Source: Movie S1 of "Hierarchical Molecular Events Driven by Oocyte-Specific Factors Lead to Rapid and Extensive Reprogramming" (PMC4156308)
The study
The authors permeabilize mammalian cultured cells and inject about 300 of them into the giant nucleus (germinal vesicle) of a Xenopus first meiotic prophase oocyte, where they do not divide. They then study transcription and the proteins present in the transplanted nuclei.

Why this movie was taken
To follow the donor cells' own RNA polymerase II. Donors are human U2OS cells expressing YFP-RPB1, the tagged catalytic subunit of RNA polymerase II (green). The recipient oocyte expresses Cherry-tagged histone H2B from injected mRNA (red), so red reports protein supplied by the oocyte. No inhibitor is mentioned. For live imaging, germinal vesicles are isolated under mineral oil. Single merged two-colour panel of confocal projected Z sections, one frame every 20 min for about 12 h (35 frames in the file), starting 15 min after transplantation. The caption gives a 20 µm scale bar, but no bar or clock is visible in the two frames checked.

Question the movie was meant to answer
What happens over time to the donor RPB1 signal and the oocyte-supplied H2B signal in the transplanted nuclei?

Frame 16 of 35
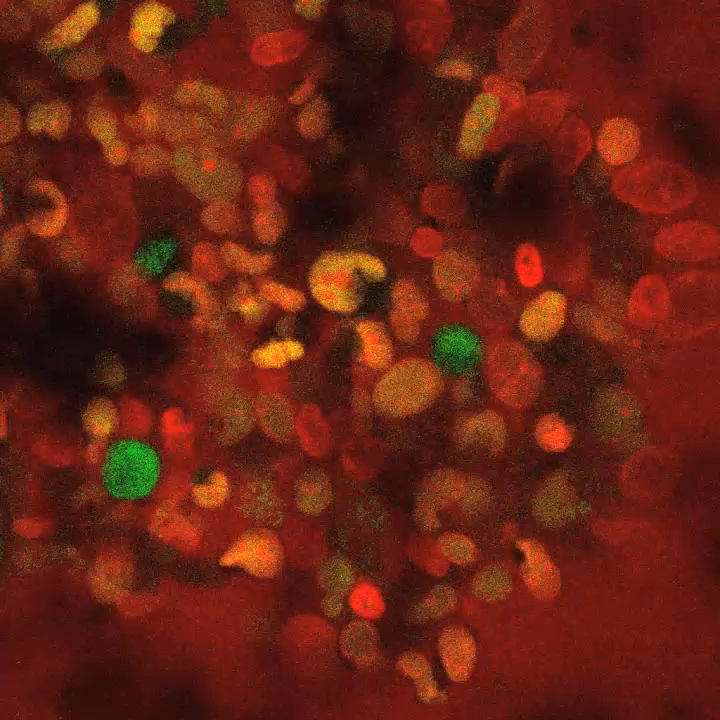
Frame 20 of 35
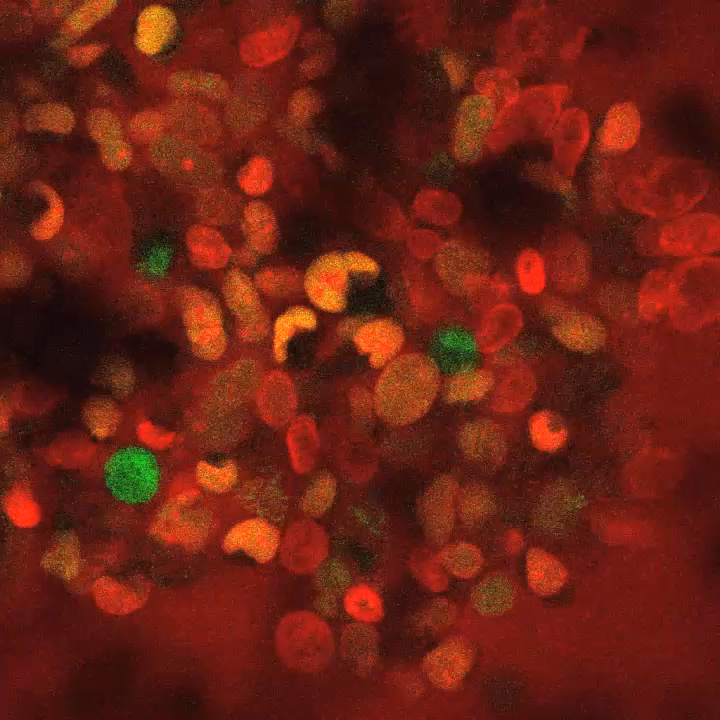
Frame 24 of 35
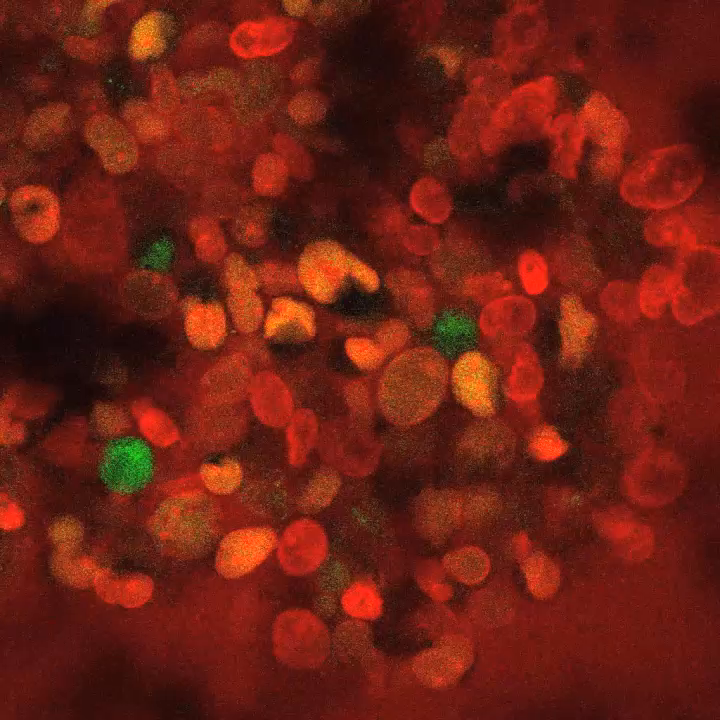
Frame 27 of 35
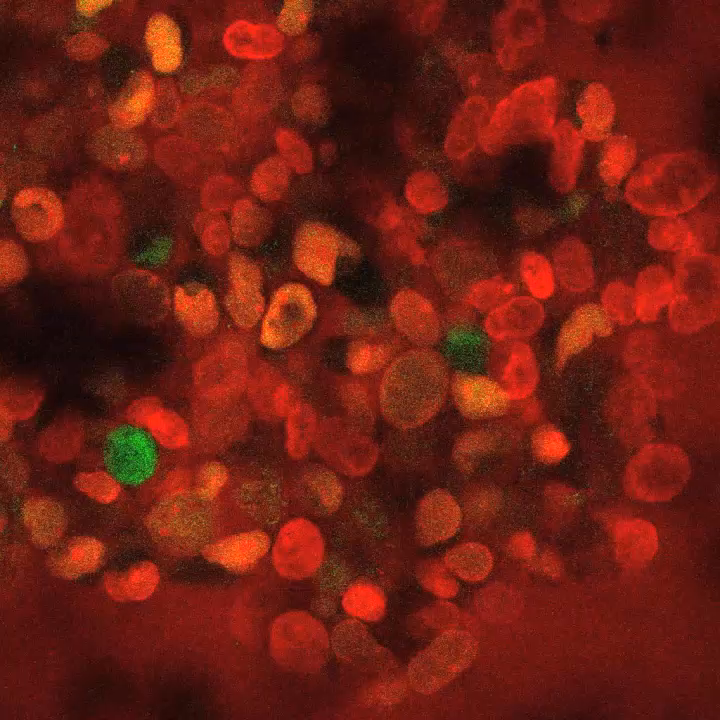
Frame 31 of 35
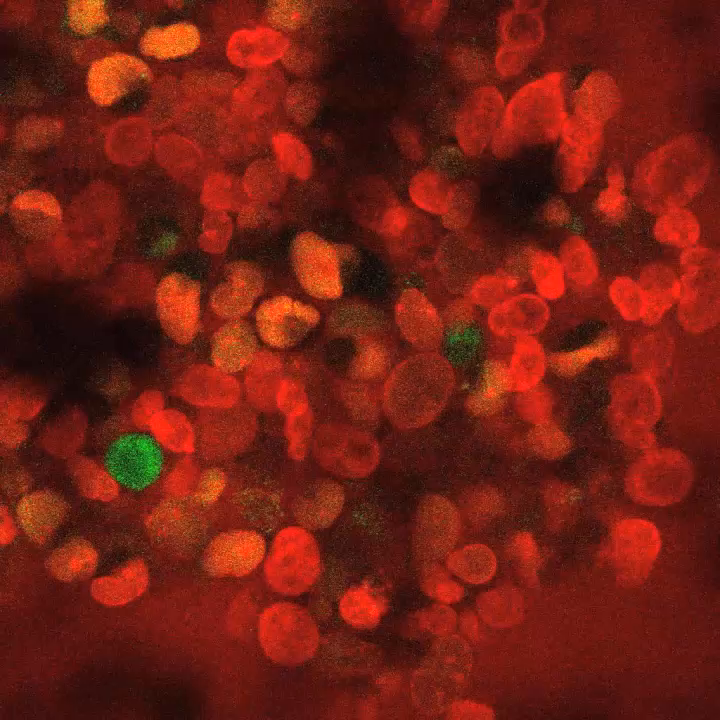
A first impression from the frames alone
Nuclei that keep donor RPB1 alongside oocyte H2B are often the ones joined to an H2B-free cap. Seen: after about 5 h the nuclei that stay clearly mixed often sit against or wrap a dark, H2B-excluding cap, whereas many nuclei with little RPB1 and an H2B rim have no visible cap. The large oval below the centre fits this, with no cap and near-complete late loss; it was mixed earlier, so lack of a cap does not mean immediate loss. The notes treated the central nucleus as a single case and did not test caps as a predictor. Inference: a cap may mark a cell whose plasma membrane and nuclear envelope are only partly opened. Small tagged histone could then enter by pores or import while the very large polymerase complex cannot easily leave. That would make retention a matter of envelope integrity rather than tight chromatin binding.

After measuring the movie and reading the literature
Nuclei with leftover cytoplasm contain more donor polymerase
In this one movie, 6 of 7 human nuclei judged to sit against a dark pocket, probably leftover donor cytoplasm, still held clear donor RNA polymerase II at about 11 hours, against 8 of 85 other segmented nuclei, but whether the pocket slows the loss, and how, is not settled.

The tests that would settle the cause (full Z stacks, size-graded dextrans, membrane or pore markers) cannot be run on this file. What follows is an association in one oocyte nucleus.

The movie follows human nuclei carrying YFP-tagged RPB1 in a frog oocyte nucleus supplying red H2B. The first reader noticed that nuclei keeping both often touch a dark cap. That is so here. After correcting green for red bleed-through and calling caps on shuffled red-only crops, 6 of 7 capped nuclei were clearly YFP-positive at about 6.6 h against 12 of 40 uncapped, and 6 of 7 at about 11 h against 8 of 85 uncapped segments. The difference survived different treatment of doubtful caps and comparison with uncapped nuclei of high H2B, and at 6.6 h summed YFP was higher too, so small dense nuclei are not the whole story. Exceptions exist both ways. An automatic darkness score found nothing, because large shadows swamp it; the result therefore rests on visual calls by someone who had already seen the colours.

The cap is probably leftover donor cytoplasm. In the earliest frames the central nucleus lies at the edge of a round dark body of cell size, later reduced to a cap. H2B is already in that nucleus while the body beside it is dark. Three other round bodies exclude H2B; the one measured keeps its green signal, so bleaching is minor. The group's protocol reports 95-99% permeabilised cells with the nuclear membrane spared.

Does the cap slow polymerase loss? Capped nuclei already had twice the YFP at about 4 h, so brighter donors are a serious rival. Matched for start, three hand-tracked capped nuclei kept 30-37% to about 11 h against a median of 9% in 11 uncapped nuclei, but p is 0.06, two uncapped nuclei kept as much, looser matching gives p=0.23, and an earlier automatic test showed no difference. Slower loss is a trend. Whether cytoplasm, plasma membrane or nuclear envelope is responsible is untested, so the first reader's envelope explanation is neither supported nor excluded.

The source text, Figure 3 and Figure S3, the two figures of this experiment, do not mention caps or a retaining subset; Figure 3A gives only a mean. The nearest work opened, PMC4114836, shows that opening the nuclear envelope removes a lag in H2B and B4 uptake. What remains new is a visible marker of nuclei holding more donor polymerase. The second movie lacks H2B, so no repeat was possible.

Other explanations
1. Higher starting RPB1 with similar fractional loss. For: capped nuclei about twofold brighter at frame 12; a check found no rate difference. Against: start-matched comparison gives 0.30-0.37 kept v median 0.09, but n=3 and p=0.06. 25%.
2. Tight chromatin binding of polymerase. For: nothing specific. Against: does not explain the cap. No FRAP or inhibitor, so untested. 10%.
3. Compaction or thickness. For: smaller area (1060 v 1611, p=0.065), higher H2B. Against: summed YFP also higher, and H2B-matched uncapped nuclei have little YFP. 10%.
4. Selection: caps are easier to see beside bright in-focus nuclei, and the scorer had seen the colours. H2B matching reduces but does not remove this. 10%.
5. Bleed-through, bleaching or duplicated frames: corrected or avoided; under 3%.
6. Greater mobility of capped nuclei. They visibly roll and reshape, but displacement and frame correlation did not differ from uncapped (p=0.59-0.99). Not supported.

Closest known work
Nearest: PMC4114836 (passages read): live imaging of B4 and H2B uptake; opening the interphase nuclear envelope with Triton removes the uptake lag. Same: barrier state sets protein exchange. Differs: uptake, not loss of donor protein, and no residual cytoplasm as marker.
PMC2877800 (passages read): streptolysin O protocol, 95-99% of cells permeabilised; permeabilised cells show cytoplasmic expansion. Same: a minority of closed cells expected. Differs: no donor-protein loss per cell.
PMC3538669 (passages read): donor H3.3/H3.2 loss; most nuclei lack membrane integrity at 48 h; heterogeneity suggested to reflect cell cycle. Differs: no caps, no RPB1.
PMC10924218 (passages read): lamin A/C and HP1alpha disappear and the nuclear membrane breaks down. Differs: no per-cell predictor.
PMC6393519 (abstract only): permeabilised fish cells importing egg factors.
Left as new: residual cytoplasm as a visible marker of nuclei that hold more donor polymerase; not found in 6 searches.

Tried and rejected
Automatic dark-ring score: no correlation, swamped by large shadows. Solidity: weak and in the wrong direction. Motility difference: none. H2B texture: no relation to YFP among uncapped segments (rho 0.02). First automatic loss-rate test: negative and unreliable on moving nuclei; redone with hand tracks for three capped nuclei, still underpowered and with different tracking methods for the two groups. First segmentation missed red-only nuclei and was replaced for frame 20.

